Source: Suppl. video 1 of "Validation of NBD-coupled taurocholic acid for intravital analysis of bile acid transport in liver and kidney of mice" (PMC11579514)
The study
The authors attach a small green fluorophore (NBD) to the bile acid taurocholic acid, giving 3β-NBD-TCA. They test it as a probe for bile acid transport in cultured cells and, by two-photon microscopy, in the livers and kidneys of living, anaesthetised mice, with and without loss or inhibition of bile acid carriers.

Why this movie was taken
It is the liver recording of a wild-type mouse given no transport inhibitor, the reference for the other liver movies. Green is 3β-NBD-TCA, injected into the tail vein as a 50 µg bolus a few seconds after recording starts. Red is TMRE, a mitochondrial membrane potential marker; blue is Hoechst 33258, marking nuclei. Both dyes were injected about 15 min before recording. The tissue compartments the authors measure are bile canaliculi, hepatocytes and sinusoids (blood). Single panel; the printed clock runs from 0.0 to 117.0 min. Scale bar 50 µm.

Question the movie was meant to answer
Where does the green bile acid signal appear in the normal liver, when, and how does it change over time?

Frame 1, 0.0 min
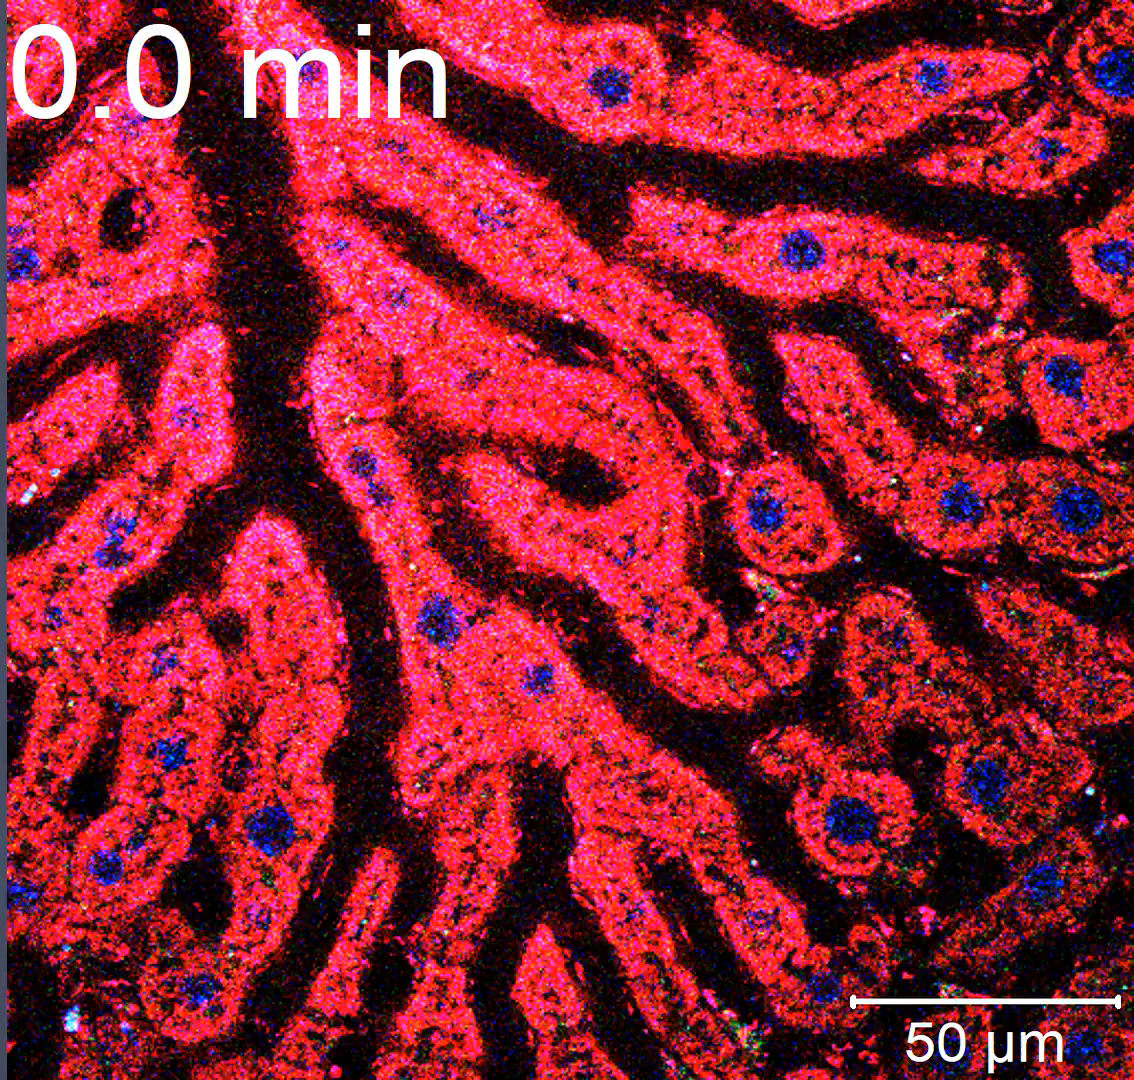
This is a living lobule in which hepatocytes, joined into branching plates one or two cells thick, lie between blood-filled sinusoids. Each hepatocyte works as a one-way pump. In normal liver, its sinusoidal membrane takes up conjugated bile acids from blood, mainly through the sodium-coupled carrier NTCP, with OATPs contributing. Its apical membrane exports them through the ATP-driven pump BSEP into canaliculi, roughly micrometre-wide channels sealed between neighbouring hepatocytes by tight junctions. Export runs against a steep gradient, and water follows to form bile. The 3β-NBD-TCA bolus will test whether the tagged bile acid takes this route, and how fast each step runs.

The system is still at baseline. The sinusoids are dark and open and join a wider channel, so no detectable probe has arrived in the blood; structure alone does not say which way the blood runs. Hepatocytes retain TMRE throughout their cytoplasm, so their mitochondria are polarised and the cells look energetically competent for transport. TMRE is weakest in the plates farthest from the wide channel. In mouse liver this dye is brightest periportally, because inflowing blood delivers it there first (PMC5316407), so the gradient is probably lobular, although depth could add to it. Hoechst marks round hepatocyte nuclei, with a few cells apparently binucleate. Canaliculi cannot yet be traced because nothing fluorescent fills them; the few scattered bright specks predate the probe and are probably autofluorescence, perhaps from lipofuscin or stored retinoids.

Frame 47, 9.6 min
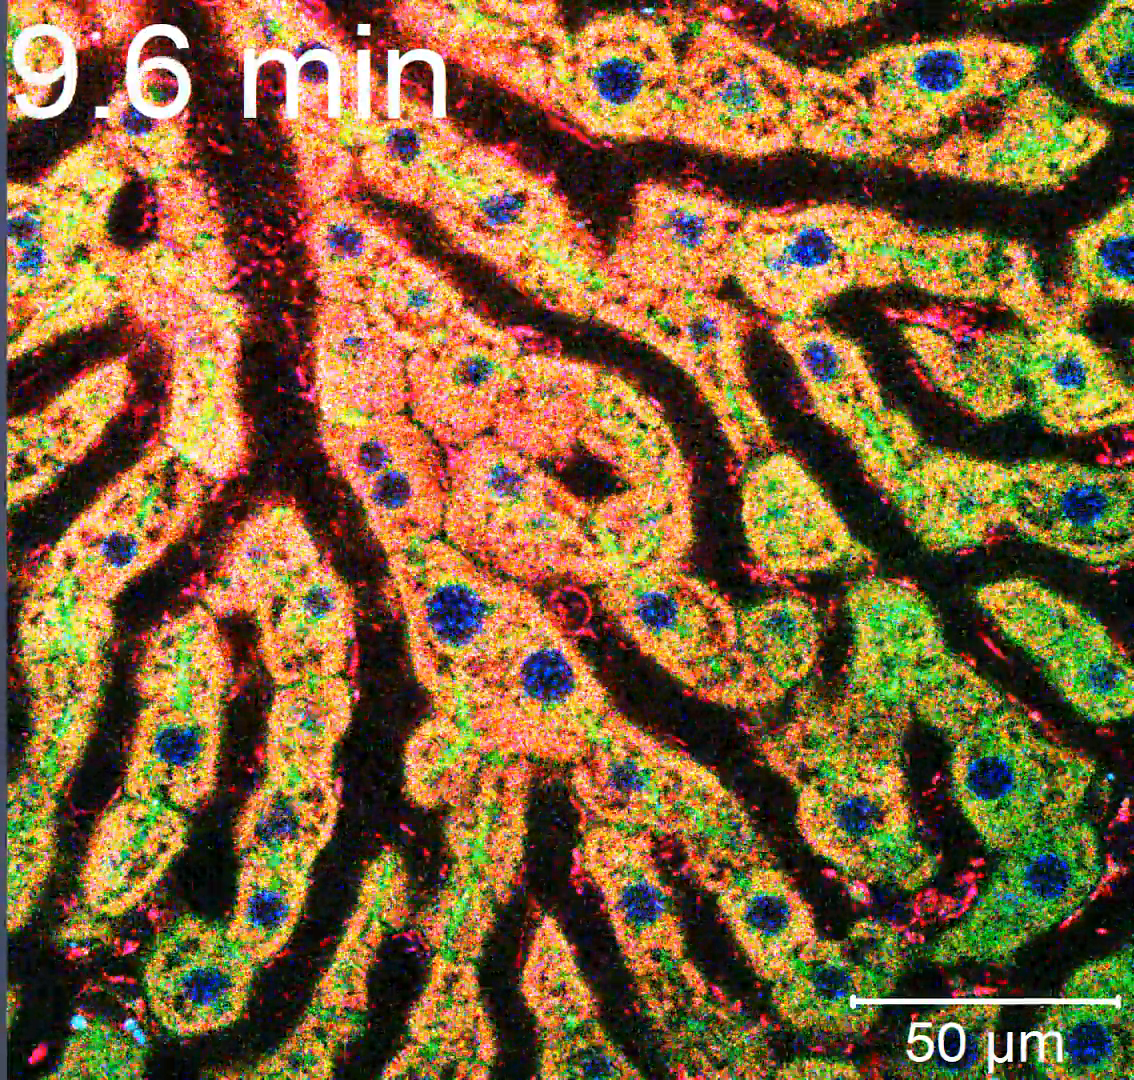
The hepatocytes have taken the bile acid out of the blood and begun passing it into bile, with uptake clearly outpacing export. 3β-NBD-TCA enters at about 0.3 min, filling the wide channel and the sinusoids next to it first and the most distant ones, some 150 µm away, a few seconds later. This order makes the wide channel the probable inflow side. Dark streaks in the labelled blood are probably blood cells that exclude the probe. Uptake starts within seconds: hepatocyte edges label first, cell interiors are already partly loaded by 0.5 min, and plates nearest the inflow load earliest. Loading is nearly complete by 2.0 min and peaks near 3 min, while the sinusoidal signal halves by about 2.3 min and keeps falling. This fits efficient basolateral uptake, probably through NTCP and OATPs, though the movie cannot separate them. The probe fills the cytoplasm but largely spares nuclei.

From about 5 min, and more clearly by 9.6 min, narrow probe-rich streaks run along the middle of plates, away from the sinusoidal faces. These are probably canaliculi filling as BSEP exports the probe. About three quarters of the peak cytoplasmic signal remains, so canalicular export looks like the slower step.

Weakly TMRE-labelled hepatocytes look richest in probe only because less TMRE masks it; they hold no more than cells near the inflow.

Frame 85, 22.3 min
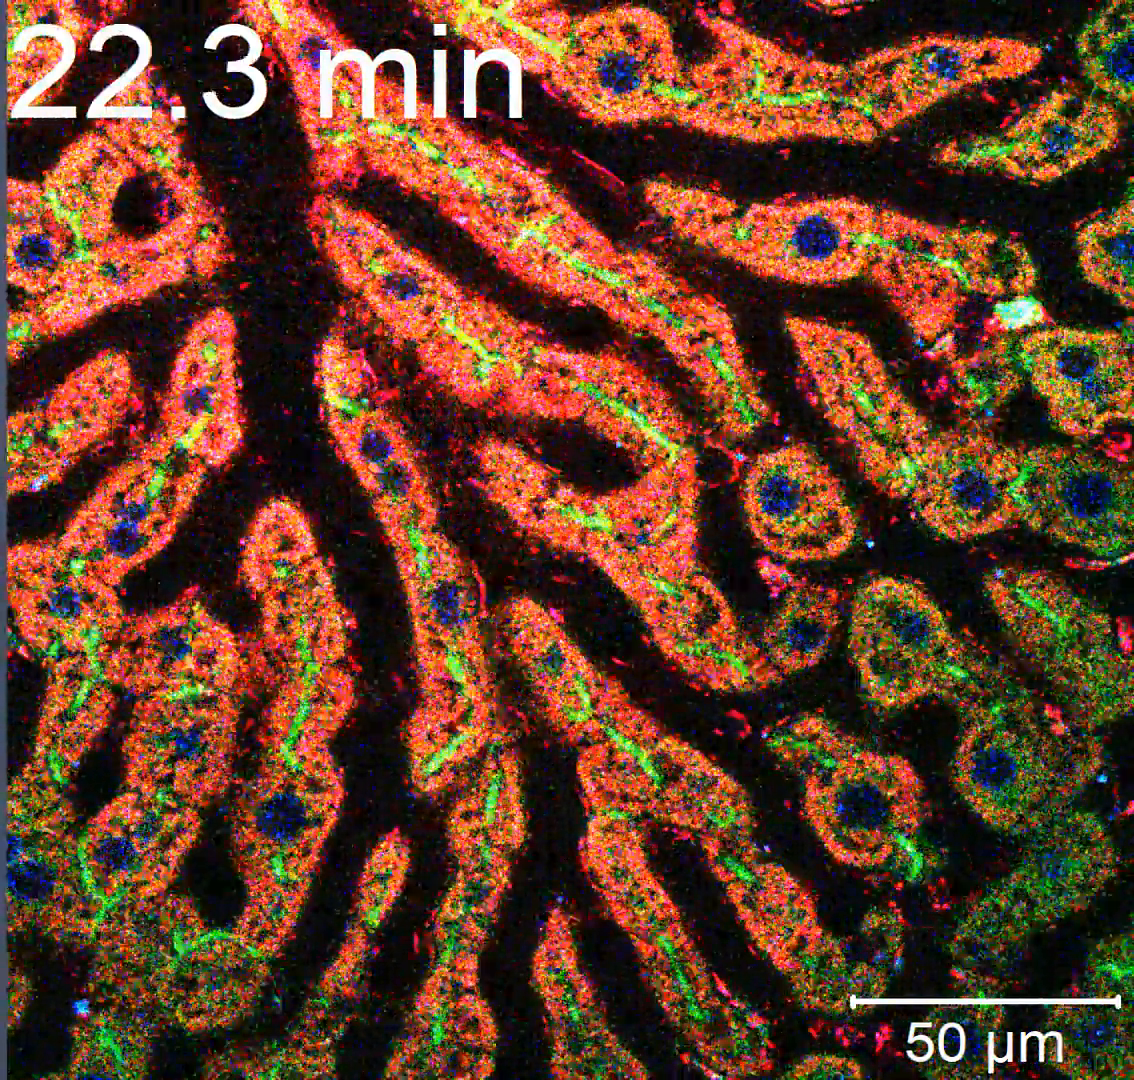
The hepatocytes are now emptying into bile. Their cytoplasm loses 3β-NBD-TCA steadily from 9.6 to 22.3 min, having shed about half of its peak rise by roughly 15 min and two thirds by 22.3 min, while the mid-plate streaks sharpen into long, sometimes branched lines between neighbouring cells. That shape and position strengthen the case that they are canaliculi. The focal plane jumps by 22.3 min, but at 20.3 min nearly the same cells as at 9.6 min are in view and already clearer, so the loss is real.

Sinusoids darken further, so there is no visible backflux, although flowing blood could dilute a small leak. The likely route is apical export, probably mainly through BSEP. Loading took two to three minutes whereas clearance is still incomplete after twenty, supporting export as the slower step. Canalicular signal reflects secretion minus drainage by bile flow, and its contrast also rises as the cytoplasm fades. Weakly and strongly TMRE-labelled plates clear the probe at similar rates.

At about 16.6 min a compact body, bright in all three channels, appears in a distal sinusoid and stays. It arrives with little change in the surrounding cells, so it is probably a nonparenchymal or blood cell carrying autofluorescent or ingested material, perhaps a Kupffer cell.

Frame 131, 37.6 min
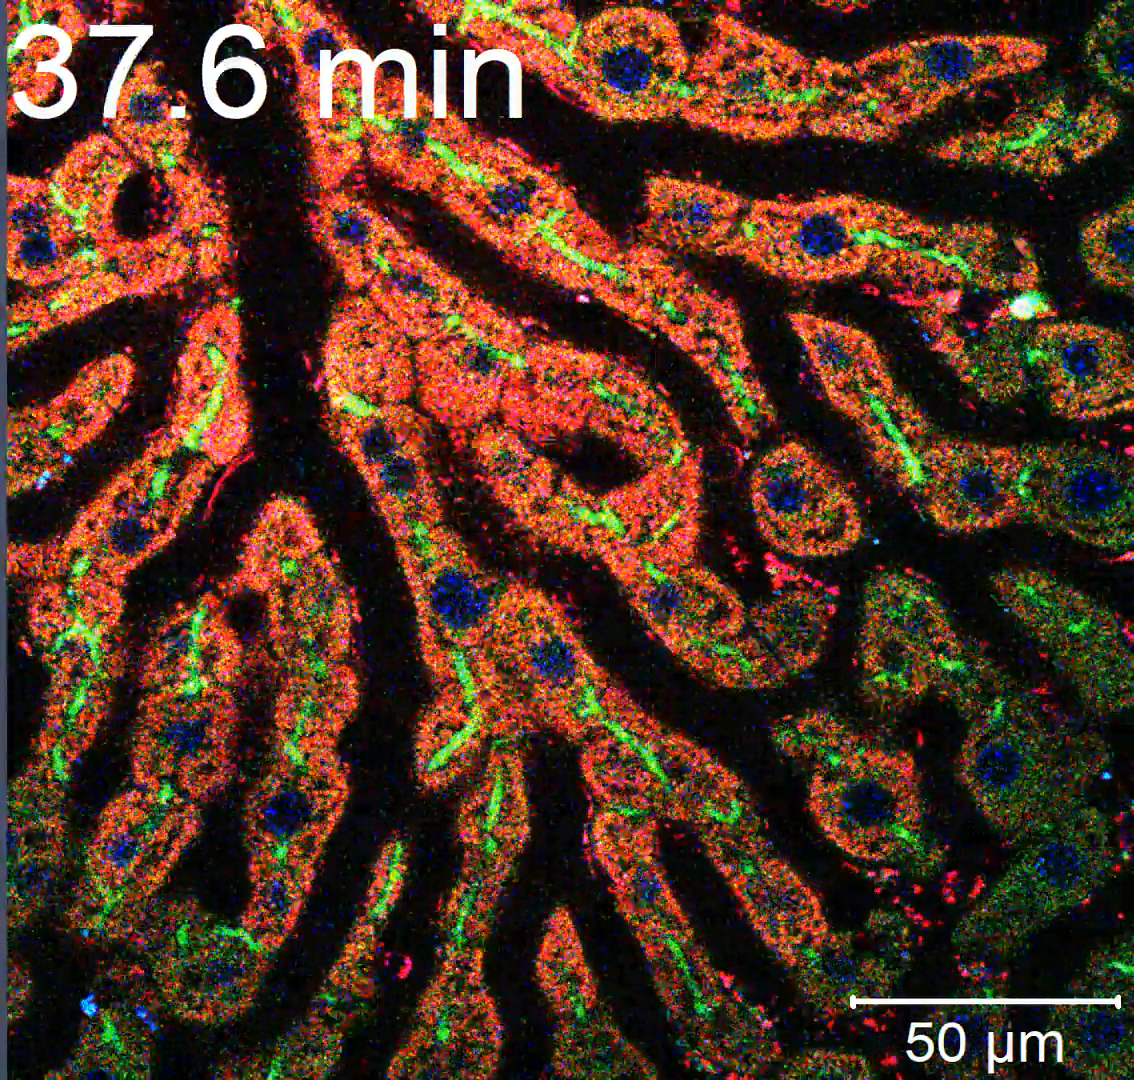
The liver has moved from rapid clearance to a slow tail, in which hepatocytes lose only a little more 3β-NBD-TCA, mostly before 30 min, while the canaliculi stay filled. The mid-plate lines remain clearly labelled throughout, and when the tissue returns close to its earlier focal plane around 32.6-35.0 min, the same branched segments reappear with little obvious loss. The gaps and new segments at 37.6 min therefore reflect another shift in plane, not canaliculi closing or opening.

Persistent canalicular signal suggests that residual secretion from the cells roughly balances drainage. Slow drainage could contribute: other intravital work suggests that solutes move through lobular canaliculi largely by diffusion (PMC7527507). Some probe may also be returning from the gut, but the sinusoids remain dark, so any such return is below detection here. The remaining cytoplasmic signal is only modestly above the level before injection, so part of it may be autofluorescence or TMRE overlap.

Weakly TMRE-labelled hepatocytes reach this tail together with their neighbours. TMRE itself is fading in hepatocytes, by about a sixth in this interval and more in the weakly labelled plates. Dye washout, bleaching or partial depolarisation could each do this, so TMRE no longer gives a firm reading of energy supply.

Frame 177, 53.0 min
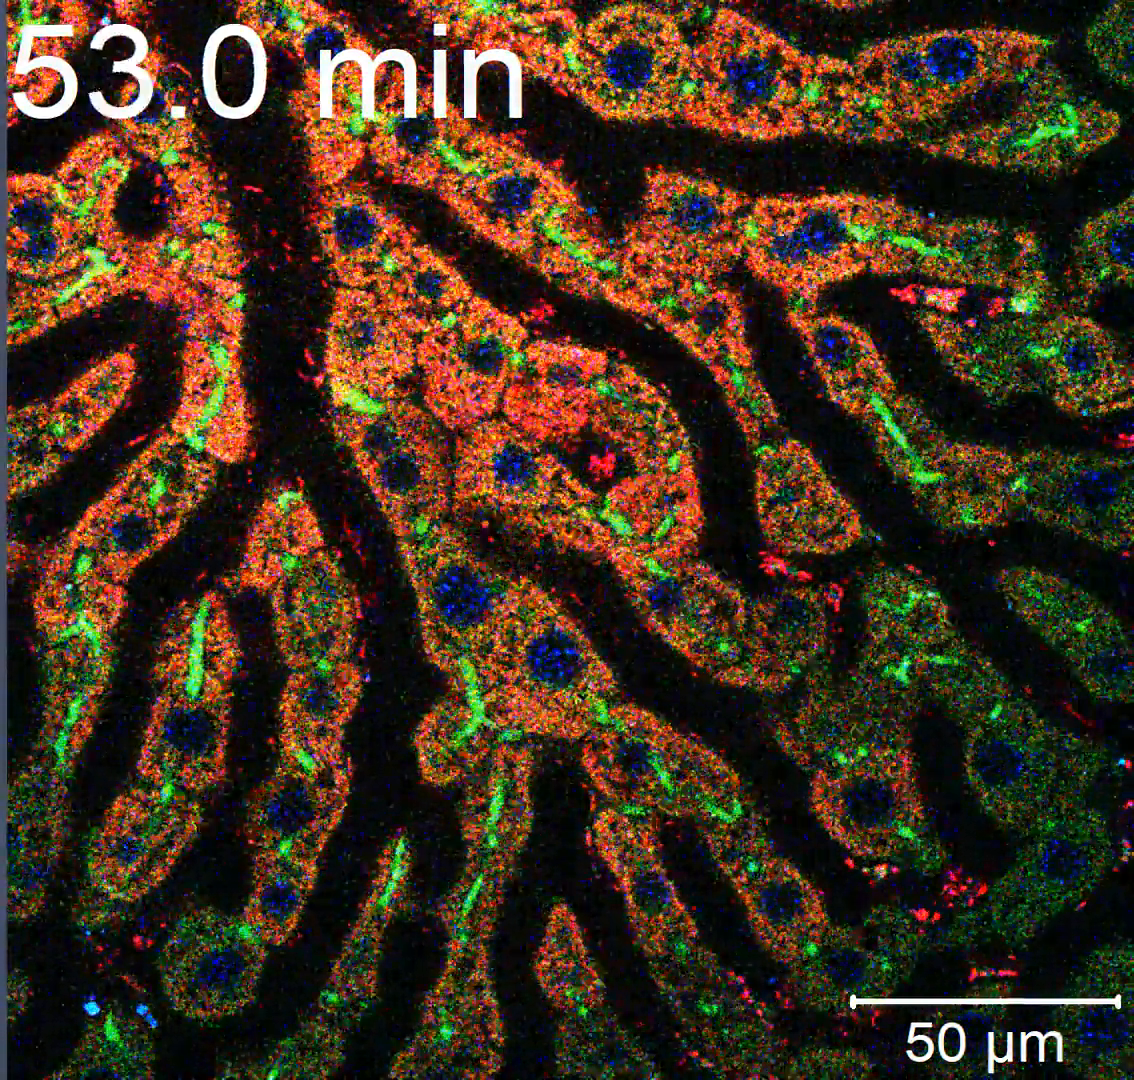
The liver stays in its slow tail. Hepatocytes keep a faint, little-changed cytoplasmic signal of 3β-NBD-TCA, and the canaliculi remain the most strongly labelled compartment. Some segments, such as those beside the branching sinusoid, persist through 53.0 min. Others shorten or vanish as the focal plane moves, especially around 50 min, so they are not evidence of drainage. Sinusoids remain dark, with no detectable backflux. This still fits slow secretion roughly matched by drainage, although little turnover in both pools would look the same. Hepatocyte TMRE falls by about another quarter with no matching change in the probe, so dye loss or bleaching is at least as likely as depolarisation.

A TMRE-positive cell now occupies the small blood space beside the central plate, which opens into a sinusoid in other planes. It is absent at 37.6 min, enters at about 39 min and stays through several focal planes to 53.0 min, so it probably lodged there. It could be a leukocyte or a Kupffer cell; no marker distinguishes them. TMRE also labels thin structures lining the sinusoids, probably mitochondria of endothelial or Kupffer cells. These cells show no comparable probe accumulation, consistent with hepatocyte-selective uptake.

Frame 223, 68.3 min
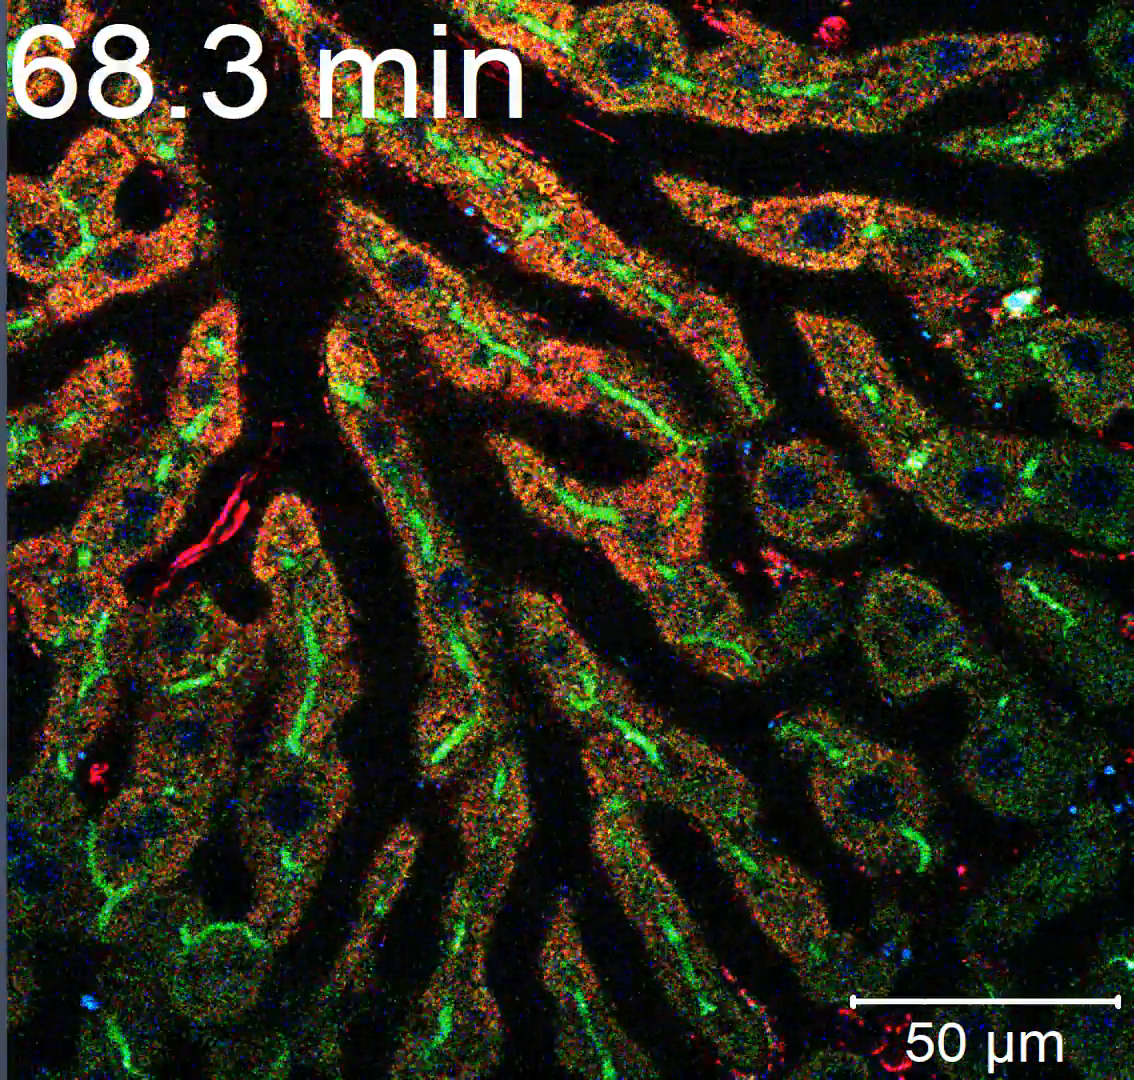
The liver holds its slow tail, with no detectable step in transport. When the tissue returns at 63.3 min to almost the 53.0 min plane, hepatocytes show a similar faint cytoplasmic signal of 3β-NBD-TCA and the same canaliculi remain filled at nearly the same brightness. Sinusoids stay dark, so there is no sign of backflux. Hepatocyte TMRE keeps falling, by about a quarter in this interval, and fades first in the plates farthest from the inflow. Hepatocytes may be pumping the dye out: TMRE behaves as a substrate of the efflux pump P-glycoprotein in T cells (PMC12213397), and hepatocytes carry that pump on their canalicular membrane. Bleaching or falling membrane potential cannot be excluded.

The longer canaliculi at 68.3 min come from another plane shift, not a new wave of secretion. This plane shows them running nearly continuously along plate midlines and curving along hepatocyte borders, as expected of a connected network between cells. They are also filled among weakly TMRE-labelled hepatocytes, so those cells probably export too.

The TMRE-positive cell in the small blood space shrinks to a trace at 58.0 min, is plain again by 59.3 and still visible at 67.6, then is out of view in the new plane. Long TMRE-rich strands fill another sinusoid at 68.3 min but not 20 s before or after, so they are probably stretched blood cells in passage.

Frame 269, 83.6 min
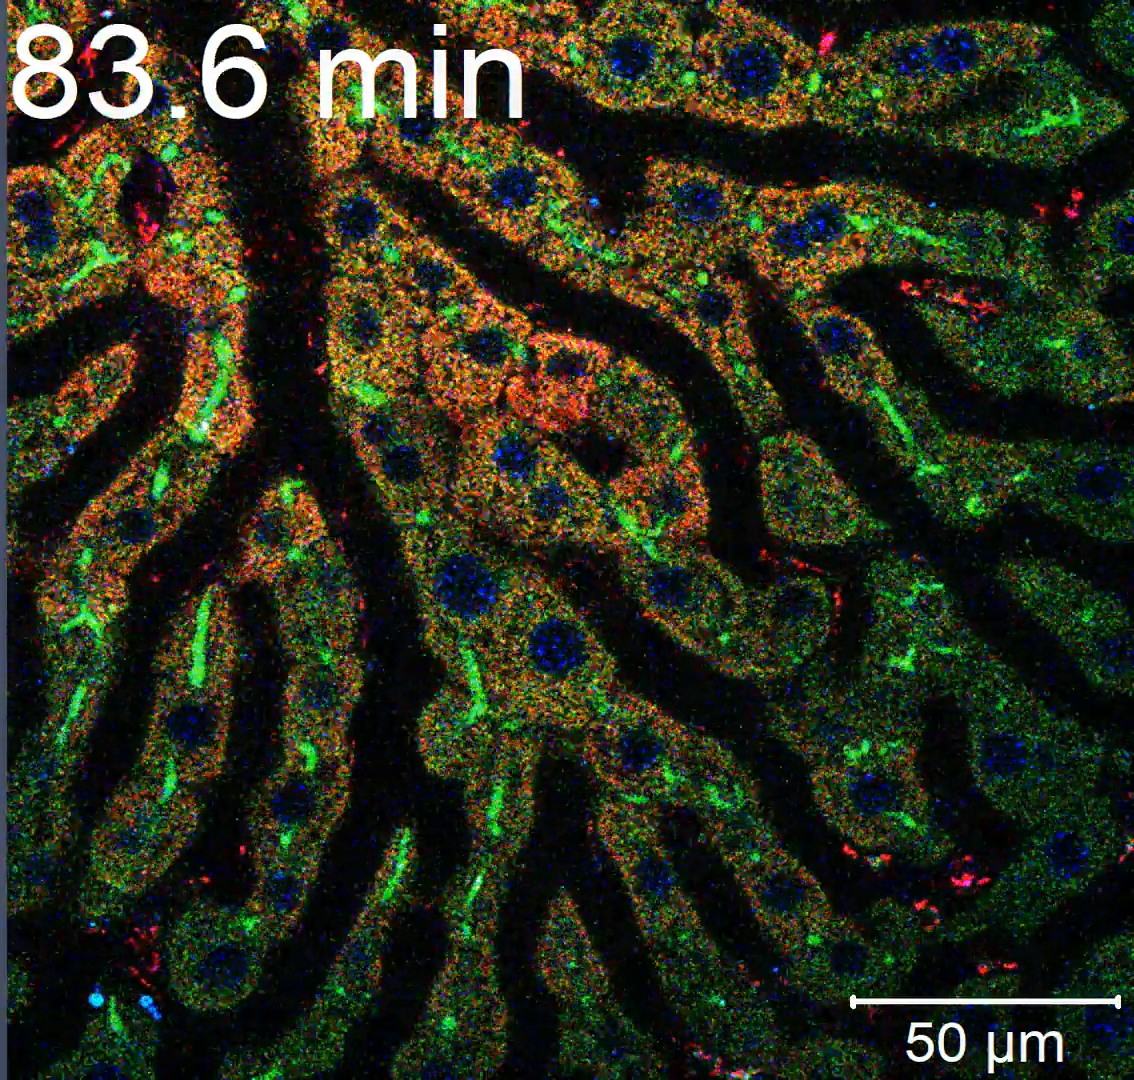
The liver remains in its slow tail: hepatocytes keep a faint cytoplasmic signal of 3β-NBD-TCA, canaliculi stay filled, and sinusoids show no returning probe. The tissue shifts plane by 71.0 min, then holds nearly steady, giving a cleaner test of persistence. Most canalicular segments last through 83.6 min, including the one along the wide blood channel, with at most slight dimming, while others flicker with small movements. Secretion balanced by drainage still fits, as does little turnover.

The plates look broader in this plane, and many canaliculi appear as short segments or dots between hepatocytes, probably because they are cut obliquely or crosswise, not because bile has drained. Larger nuclei in some hepatocytes are consistent with the polyploidy common in mouse liver.

Hepatocyte TMRE continues its long decline, losing about another quarter and making residual probe look relatively stronger. Dye efflux or bleaching could explain this, so it is not clear evidence of depolarisation. The TMRE-positive cell is not lodged in its earlier blood space when that plane returns, so it has probably moved on; only brief TMRE-positive traces pass there. TMRE-positive material appears in a small blood space beside the wide channel from about 76 min and changes shape while staying put, perhaps a leukocyte or lining cell.

